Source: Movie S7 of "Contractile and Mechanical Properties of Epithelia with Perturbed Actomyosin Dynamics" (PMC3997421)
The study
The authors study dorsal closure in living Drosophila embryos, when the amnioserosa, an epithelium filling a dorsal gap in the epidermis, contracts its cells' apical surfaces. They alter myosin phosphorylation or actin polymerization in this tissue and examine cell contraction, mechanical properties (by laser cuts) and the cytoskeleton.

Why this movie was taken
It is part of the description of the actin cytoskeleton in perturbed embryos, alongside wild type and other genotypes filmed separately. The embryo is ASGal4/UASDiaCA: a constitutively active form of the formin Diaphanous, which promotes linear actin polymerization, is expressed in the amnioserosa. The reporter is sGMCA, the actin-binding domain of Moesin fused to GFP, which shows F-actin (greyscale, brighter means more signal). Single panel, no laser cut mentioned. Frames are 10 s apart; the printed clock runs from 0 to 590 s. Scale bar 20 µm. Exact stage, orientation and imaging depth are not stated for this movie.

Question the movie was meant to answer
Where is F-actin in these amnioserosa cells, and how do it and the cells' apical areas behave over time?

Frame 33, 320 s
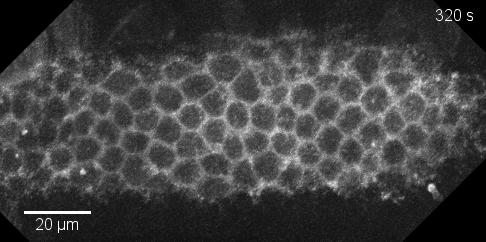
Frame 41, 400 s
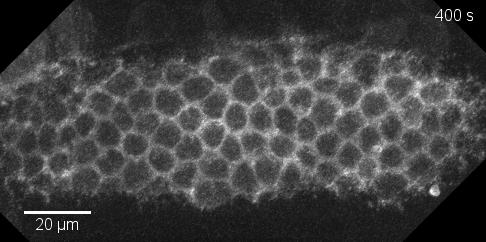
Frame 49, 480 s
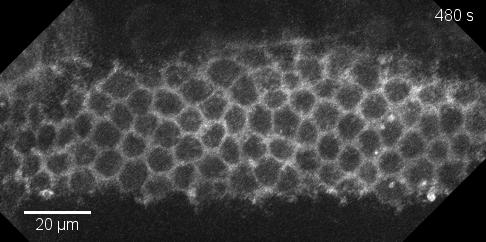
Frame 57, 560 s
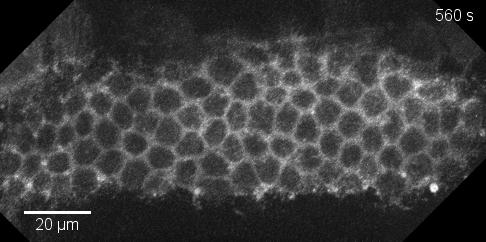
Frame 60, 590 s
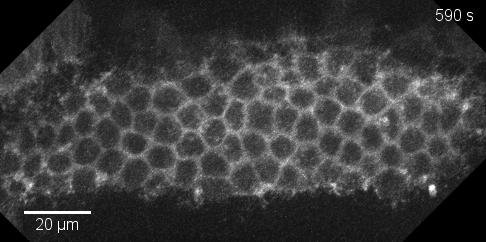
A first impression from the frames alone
Hollow F-actin bodies about 2 µm wide close into intense foci without apical constriction. Seen: a junctional body has a dim centre at 400-420 s, becomes a very bright solid focus by 430-450 s, then shrinks to a dot by 480 s. Another small ring is clear at a border at 590 s. Bordering apices show no clear constriction around them. Similar hollow-to-solid sequences were noted earlier (20-30 s in a large marginal cell, 80-100 s in a central cell). The background predicts excess linear actin, but not shells of this size. Inference: these could be actin coats on vesicles, macropinosomes, pits or small blebs, favoured by active Diaphanous. In other Drosophila tissue, Diaphanous is proposed to coat fused secretory vesicles. A protrusion crossing the focal plane is the main alternative.

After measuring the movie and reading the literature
Bright actin bodies are probably retracting blebs
In one fly embryo with an overactive actin-building protein, a 2.5 µm actin ball at a cell contact brightens, shrinks and vanishes in about 80 seconds; it resembles spots that the authors link to retracting surface blisters (blebs) in another genotype, but its reported hollow start is not distinguishable from image texture.

First, what failed. The claim that hollow bodies close into solid ones is not established. For the junctional body, rim minus centre is 15.8, -2.9 and 6.0 grey levels at 400-420 s, inside what the same search gives at random tissue places (95th percentile 18-20). Among tracked foci, 1 of 15 tested in DiaCA and 71 of 447 in ctMLCK pass a hollow test, not above weak-maximum controls, and the mean centre is always brighter than the rim. The ring appearance at frames 41 and 43 is by eye only, and clipping then hides the centre.

What is seen: one compact F-actin body at a cell contact reaches 2.5-2.6 µm at 410-430 s, shrinks to 0.8 µm at 480 s and is gone. Two of two adjoining apices measured stay near 26-32 µm2. A second body near another cell follows a similar course at about 60-160 s.

What may explain it: bleb retraction, about 60%, inferred. One body at the tissue margin scores as a real ring (28-38 in its best frames). A dim lobe bulges from it at 290-340 s and rounds up, and a bright ring stands there at 410-430 s. This is the expected order for a bleb: cytoplasm bulges, a cortex forms, contraction withdraws it, with published growth of 10-30 s and retraction of 1-2 min. But it is one body, long-lived, and could be a dying-cell fragment or hemocyte.

In sister movies, 0 tracks are found in wild type, 23 in DiaCA and 605 in ctMLCK. There, in one close-up, rimmed bags shrink to bright spots. Commoner foci without DiaCA argue against a Diaphanous-specific coat as their general cause. Yet counts depend on threshold, each genotype is one embryo, DiaCA tracks last longer (median 120 against 70 s), and 7 of 23 run to the end. I therefore do not call all DiaCA foci blebs.

The source paper links ctMLCK foci 'probably' with bleb contraction (Fig. 5C). In the passages and figure opened it says nothing of blebs in DiaCA. What is left as new is small: rare bodies of similar look in one DiaCA embryo. A vesicle coat, a protrusion crossing focus or a plain actin clump stay open until a membrane marker and z-stacks are used. Verdict: real bright body, likely ordinary; hollow-to-solid unproven.

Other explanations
(a) Actin coat on a vesicle, macropinosome or pit favoured by active Dia: ~15%. For: size, no clear constriction. Against: such foci are commoner in ctMLCK without DiaCA, and the coat's hollow stage is not measurable; untested without membrane or fluid marker. (b) Protrusion tip or fold crossing the focal plane: ~13%. For: depth unknown, would explain appearance and shrinkage. Against: two neighbouring apices stay in view with steady area. (c) Local actomyosin focus or junctional actin clump without a bleb: ~7%. For: solid centre on average, medial actin reported by the authors for DiaCA. Against: compact, round, clipped brightness. (d) Apoptotic fragment, delaminating cell or hemocyte: ~4% for the junctional body, ~25% for the long-lived marginal body (about frame 26 to 60). (e) Noise or compression: ~1% for the bright body, but a sufficient explanation for its dim centre.

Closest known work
PMC3997421 (source; passages and Fig. 5 opened): nearest. Same: dense transient F-actin foci in amnioserosa attributed to bleb contraction. Differs: stated for ctMLCK, not DiaCA. PMC4632591 (passages opened): bleb cortex reforms and retracts in 1-2 min; differs as a model of isolated cells. PMC2064524 (Reassembly of contractile actin cortex in cell blebs; seen only in the reference list, a check, NOT opened). PMC3443221 and PMC4110400 (search abstracts only): mDia formins and blebs; cortex nucleators. PMC9102720, PMC12402285, PMC4718732, PMC3174941 (opened by keyword passages): no bleb passage returned. Dia coats on secretory vesicles: not searched. Left as new: one DiaCA embryo has rare bodies resembling the ctMLCK foci.

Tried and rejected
Ring-template count: rejected, wild-type texture triggers it (r>0.6, rim contrast>0.2: 105 DiaCA, 204 wild type, 150 ctMLCK; only r>0.7 with contrast>0.4 orders them 19, 8, 52). Hollow test on tracks: not above control. Ring statistic on the junctional body: inside the random range. Focus counts depend on threshold and on each movie's median: per frame per 1000 µm2, at >0.7, 0.51 DiaCA, 0.014 wild type, 8.5 ctMLCK; at >0.3, 18.2, 4.5 and 18.9, so the ctMLCK excess vanishes at low threshold. Display scaling differs and S7 dims from 110 to 91. A check returned nothing and a check crashed; rerun as 20 and 39. Searches for DiaCA blebs in amnioserosa returned no match.

